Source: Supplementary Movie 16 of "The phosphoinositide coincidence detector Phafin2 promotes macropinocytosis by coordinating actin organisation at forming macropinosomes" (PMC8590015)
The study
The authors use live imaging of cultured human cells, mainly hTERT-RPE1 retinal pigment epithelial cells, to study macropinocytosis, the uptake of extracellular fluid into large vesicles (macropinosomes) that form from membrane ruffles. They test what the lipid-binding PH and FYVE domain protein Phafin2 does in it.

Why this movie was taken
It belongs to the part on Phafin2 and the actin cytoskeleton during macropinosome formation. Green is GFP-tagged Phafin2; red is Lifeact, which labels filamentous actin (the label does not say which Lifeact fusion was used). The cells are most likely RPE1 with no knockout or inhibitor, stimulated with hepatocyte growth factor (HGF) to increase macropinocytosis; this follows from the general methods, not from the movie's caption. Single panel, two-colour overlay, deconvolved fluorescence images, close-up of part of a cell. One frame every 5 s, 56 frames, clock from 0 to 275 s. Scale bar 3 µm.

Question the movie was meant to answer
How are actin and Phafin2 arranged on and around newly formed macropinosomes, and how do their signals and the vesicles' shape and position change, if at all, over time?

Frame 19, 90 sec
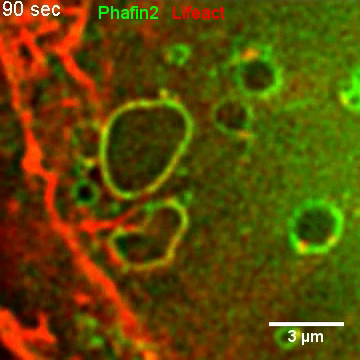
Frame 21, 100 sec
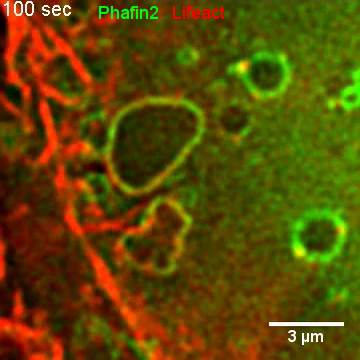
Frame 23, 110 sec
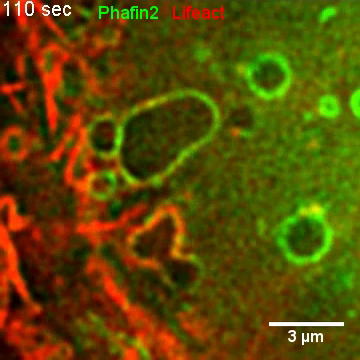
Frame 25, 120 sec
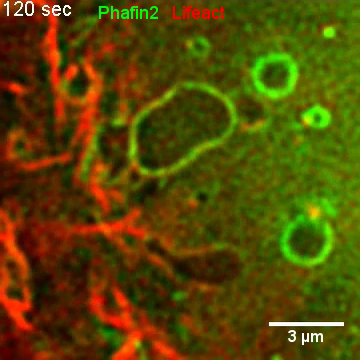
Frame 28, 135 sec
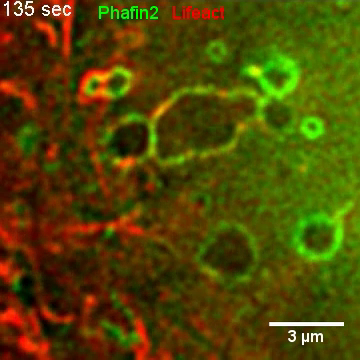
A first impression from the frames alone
A second actin episode seems to reset the Phafin2 coat: two vesicles lose Phafin2 while actin deforms them and regain it afterwards. Frames show the same order on two vesicles. A Phafin2-bearing rim becomes Lifeact-rich (lens 100-115 s, large one 150-170 s). The vesicle then reappears as an inward lobe with little Phafin2, and a thin Phafin2 rim with little actin returns (lens about 125-135 s, large one 205 s). The large one had carried its first coat for over two minutes, long for a stage described as transient. Two-phase Phafin2 recruitment is reported. Inference: the phases may be separated by an actin recoating and constriction event that strips or converts the lipid, rather than by a simple timer after scission. At 195-200 s the large lumen is less dark and its edge softer than its neighbours', so part of the bare interval could be optical.

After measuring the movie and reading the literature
Late actin pulse precedes first Phafin2 loss
In one cell, five of five tracked vesicles, picked by eye, gained an actin pulse late in their first Phafin2 stage and lost actin and Phafin2 together within about 5-25 s of its peak; Phafin2 clearly returned on four of the five.

Tests that would decide cause (actin block after closure, lipid probes, a closure marker, z-stacks, Lifeact in a second cell) could not be run, so the claim here is about order, in one cell.

A macropinosome must shed the actin that shaped it before it becomes an endosome. The first reader saw two vesicles gain actin again, lose Phafin2 and regain it, and proposed that actin resets the coat.

The order is there for the lens vesicle. Lifeact climbs from near background at 75 s to about 1.06 above it at 105 s; Phafin2 falls from 1.35 to 0.23 by 120 s and recovers to about 0.5 by 130 s and 0.98 by 210 s. On the large vesicle cup actin decays, Phafin2 stays about 140 s, Lifeact peaks again at 1.38 and both fall within about 20 s. Its Phafin2 return is faint by eye and not firmly measurable (0.2-0.35), and it drifts out of plane. Defocus does not explain the lens.

Movie 15 is the parent field. Three more macropinosomes in it show the same order, giving 5 of 5 tracked, chosen by eye, all in one cell. Phafin2 half-loss follows the actin peak by 5-25 s, while tracked first phases last 60-140 s. Only two vesicles show the cup coat decaying before the second rise. Movie 17, an independent cell with Filamin A, is weakly compatible.

Several measurements oppose the reset idea. The large vesicle had an earlier actin bump, 0.75 at 90 s, with no Phafin2 loss for about 75 s. Phafin2 does not drop sharply until actin leaves, and the two half-losses fall within 5 s of each other. The actin-rich body of the lens mid-passage keeps at least as much Phafin2 as its actin-poor lobe. V5 loses and regains Phafin2 without visible constriction. Actin as the cause is therefore untested and not favoured; a shared lipid change, or Phafin2 helping actin leave as the authors propose, fits as well or better.

Most of this is in the paper. Fig. 6h appears to show the lens vesicle; the text says vesicles lose the first Phafin2 phase directly after passing an actin gap; Fig. 6c shows a small actin bump falling with Phafin2, and Fig. 6k one declining actin phase. The nearest other paper opened, on CYRI-A, describes related actin clearance. What remains new is small: a late pulse resolved from the cup coat, and its short lead on Phafin2 loss after a plateau of variable length.

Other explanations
(1) A shared upstream lipid change drives both the pulse and the joint loss: fits simultaneity and the paper's coincidence-detector data; no lipid probe here; about 50% as mechanism.
(2) Phafin2 helps actin leave (the authors' direction): knockout vesicles retain Filamin A (text); does not itself predict a late rise; about 25%.
(3) Actin recoating strips Phafin2 (first reader): fits the order; the evidence under AGAINST weighs against it; about 15%.
(4) Timer after scission: tracked durations of 60 to at least 140 s against lags of 5-25 s disfavour one fixed time, but closure was not measured and n is 5; not excluded.
(5) Z motion or defocus: unlikely for the lens; may account for the large vesicle's faint return.
(6) Passive contact with cortical meshwork instead of new assembly: open for the lens and large vesicle; less likely for V5, whose rim brightens broadly. Lifeact cannot separate them.
(7) Falling red background inflates relative Lifeact: partly true for V3 (raw excess 10.8 to 22.4 counts, modest); not for V4 (about 7 to 27 counts, stable background); V5 raw excess still rises (about 7 to 22 counts).

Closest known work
PMC8590015 (source, opened), nearest: same sequence, apparently the same lens vesicle, joint actin and Phafin2 loss and later return. Left as new: the late actin pulse resolved apart from the cup coat (2 of 5 vesicles), its 5-25 s lead on Phafin2 loss (5 of 5), and a long first phase.
PMC8236918 (CYRI-A, passages opened): actin on cups and nascent macropinosomes precedes CYRI-A by about 36 s, overlap about 54 s, both then decrease; authors speculate on coat removal; no Phafin2 imaging or second pulse in the passages read.
Openings only, not opened: PMC7744523 (F-actin must leave phagosomes before lysosome fusion), PMC8325962 (Phafin2/JIP4 on recycling tubules), PMC8355319 (macropinosome formation in 3D). Actin flashing on phagosomes is a lead from memory that my searches did not retrieve; untested.

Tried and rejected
First rim measurement gave NaN (empty distance bin); corrected in a check. Movie 17 contours failed in a check and are not used; the second try gave Filamin A about 0 at 20-45 s, 0.10-0.22 at 50-75 s, then about 0 from 90 s, with Phafin2 0.2-0.5, about 0 at 90-110 s, up to 0.39 at 130 s. Those contours are still imperfect at 75-95 s and the nearby cortex contaminates the early frames, so it is weak support. V3 first looked like a case with no actin recoating; measurement and the red channel showed a modest rise. Fusion as the source of the large vesicle's late Phafin2 was considered and not established. In Movie 17 the bare vesicle seems to merge with a coated neighbour at 135-140 s, so later rim signal is not counted.

